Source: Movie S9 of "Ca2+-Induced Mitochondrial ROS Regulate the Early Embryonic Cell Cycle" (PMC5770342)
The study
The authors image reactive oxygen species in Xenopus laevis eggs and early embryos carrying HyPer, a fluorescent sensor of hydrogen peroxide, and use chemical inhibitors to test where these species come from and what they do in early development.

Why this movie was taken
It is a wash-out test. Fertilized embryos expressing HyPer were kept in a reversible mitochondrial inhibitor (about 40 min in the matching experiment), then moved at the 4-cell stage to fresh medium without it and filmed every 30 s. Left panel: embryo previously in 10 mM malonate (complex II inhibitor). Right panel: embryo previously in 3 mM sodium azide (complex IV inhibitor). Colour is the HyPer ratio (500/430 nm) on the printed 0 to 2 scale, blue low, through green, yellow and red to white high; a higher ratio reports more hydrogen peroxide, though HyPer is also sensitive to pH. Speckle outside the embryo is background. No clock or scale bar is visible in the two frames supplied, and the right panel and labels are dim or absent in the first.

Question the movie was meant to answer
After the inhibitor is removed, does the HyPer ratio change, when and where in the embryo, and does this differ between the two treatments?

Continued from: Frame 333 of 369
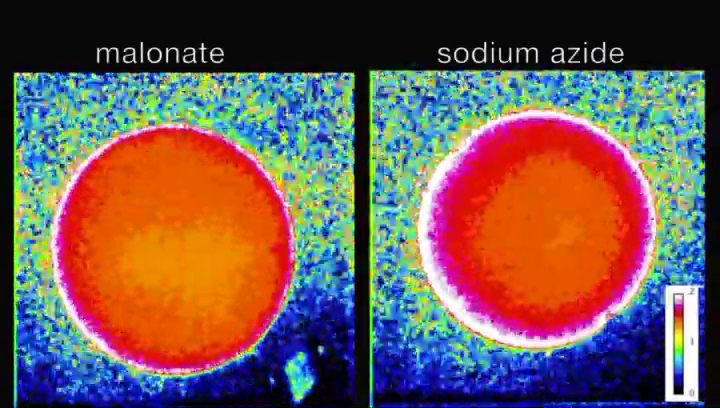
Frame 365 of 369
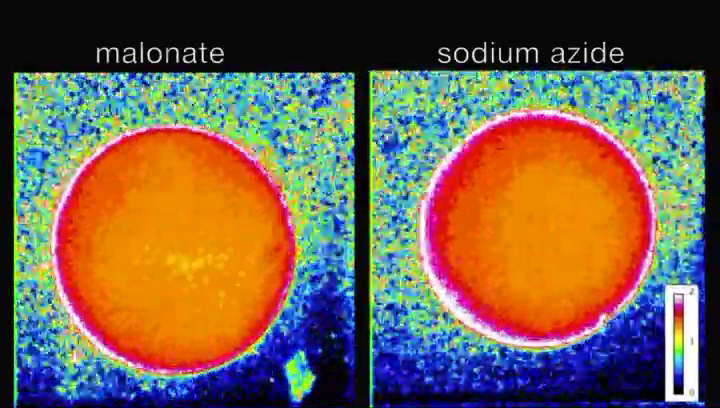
Both embryos' HyPer becomes less oxidised over perhaps 3.5 min, but at different paces. The azide-treated embryo's lower core zone grows from a few flecks to cover most of its centre, and its off-scale rim thins, mostly in the earlier part. The malonate-treated embryo's lower zone widens early, then its fall slows, adding only scattered, still lower flecks at the centre. The fragment beside it shows no matching fall.

Peroxide removal by thiol systems probably still exceeds formation, though falling pH could contribute. Both ratios remain far above their starting levels, so the respiratory block has not returned. The malonate embryo's slowing could mean formation and removal are nearing balance, or a cell-cycle low point.

Early cleavage cycles in this species last about 30 min (PMC3921120), so a fall of about 10 min could be half of one. Its size, about 0.3 in the azide embryo and 0.15 in the malonate embryo, is also similar to the cyclic HyPer swings in the study's other cleaving embryos (Movies S10 and S11), whereas the rise here was several times larger. That fits a cell-cycle rhythm superimposed on recovery, but an overshoot settling to a steady state would look similar. The azide embryo keeps a small lower marginal notch while the malonate outline is smooth, so their cycles may be out of step.

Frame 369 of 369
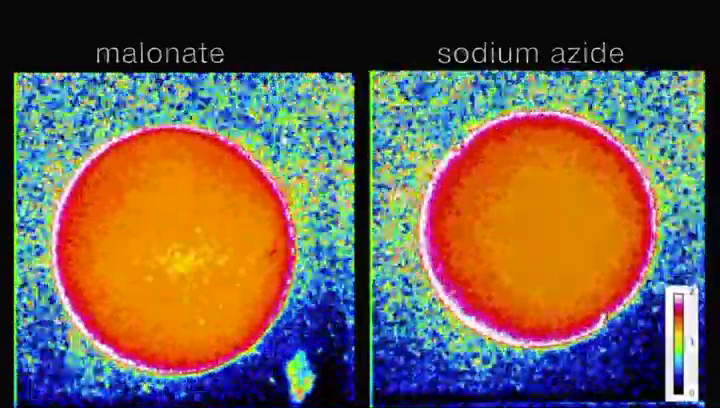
Both embryos' HyPer becomes slightly less oxidised in what is probably one last 30 s step, continuing the shared fall. The azide-treated embryo's lower core zone spreads a little further outward, while the malonate-treated embryo's lowest flecks gather into a slightly denser central cluster. After that step the medium speckle repeats, so the azide embryo's later darkening is the panel fading out, not peroxide loss.

Peroxide removal probably still slightly exceeds formation, though falling pH could contribute. Over the whole movie, HyPer oxidation rises throughout both embryos after wash-out, fastest in the azide-treated one, which starts lower and overtakes. That fits reversible release of complexes IV and II and a mitochondrial contribution to peroxide, but lacks a pH-matched control. The movie ends before a second rise or a plateau could separate a cell-cycle oscillation from a settling overshoot. The azide embryo's lower notch persists, with no furrow resolved.

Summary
In these cleaving frog embryos, mitochondria pass electrons through complexes II and IV. Leaked electrons form superoxide, then hydrogen peroxide, which oxidises HyPer while thiol systems reduce it. The ratio therefore reports a running balance, with some pH sensitivity. The movie holds each image for about four frames; at 30 s per image, its 58 images span about 28 min. Time since wash-out is unknown.

At first, mean HyPer is about 0.7 in the malonate-treated embryo and about 0.3 in the azide-treated embryo. Both then rise throughout. At about 5 min (frame 167) the malonate embryo is still well ahead, 0.94 against 0.54. The azide embryo then accelerates, draws level at about 14.5 min (frame 246) and overtakes. It peaks near 1.67 at 18.5 min (frame 280), with a core near 1.55; because its rim is off scale, the true mean is higher. The malonate embryo levels off near 1.5 at 19.5-20.5 min (frames 288-297) and falls clearly from about 21 min. At the end the azide embryo is still falling slowly and the malonate embryo hardly at all, with both means near 1.35-1.4 and both cores near 1.3. Marginal notches come and go, probably as blastomeres divide. In the azide embryo they return at the same sites after only about 10 min, too soon for each return to mark a new 30 min cycle, so they are a poor division clock.

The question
Partly answered. The ratio clearly rises after both treatments, across the whole embryo, with the rim highest almost throughout (frames 122, 167, 254 and 369). All parts of the azide embryo reach half their rise within about a minute, and most of the malonate embryo does so too, so I see no separate local source or inward-travelling wave. The treatments differ: the azide embryo starts much lower, rises almost twice as far in similar time, overtakes (frames 241-254), and turns down first, by only 1-2 min. Both end well above their starts (frame 369).

This fits reversible block and a mitochondrial contribution to peroxide. It does not prove it: within this movie there is no pH-matched control, continuously inhibited embryo or untreated embryo, only one embryo represents each treatment, and the start of recovery may be missed.

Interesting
1. Both embryos overshoot and fall, slightly out of step. The falls (about 0.3 and 0.15) are similar in size to the repeated HyPer swings in cleaving embryos of the same study (Movies S10 and S11), while the rises (about 1.35 and 0.8) are several times larger. A cell-cycle rhythm riding on recovery would give this, since early cycles last about 30 min (PMC3921120), but so would a burst settling as removal catches up. The fall is fairly certain, the rhythm is not, and ratios from separately scaled movies compare only roughly. Longer filming with a division marker, with and without cell-cycle arrest, would separate these.

2. The azide embryo starts lowest, although blocking complex IV and catalase might be expected to raise peroxide. Peroxide formation may need sustained electron flow or a high membrane potential: in mammalian mitochondria, blocking complex IV can suppress the superoxide made by reverse electron transport (PMC11066467). Azide may instead acidify cytoplasm. Its fast recovery could reflect rapid azide exit or oxidation of accumulated succinate. The pattern is clear, its cause is not. Test with SypHer, a pH-matched sensor, plus oxygen-consumption, membrane-potential and succinate measurements.

3. The rim-to-centre gradient persists as the whole ratio rises and falls. The cleaving embryos of Movies S10 and S11 also read higher at the rim for most of their length, so wash-out probably did not create it. Cortical cytoplasm might differ in mitochondria, thiol capacity or pH, but the raised rim's shared broader side here suggests an optical part. My confidence in a biological gradient is low. Rotating embryos, imaging SypHer, and calibrating HyPer with saturating peroxide then reductant would test it.

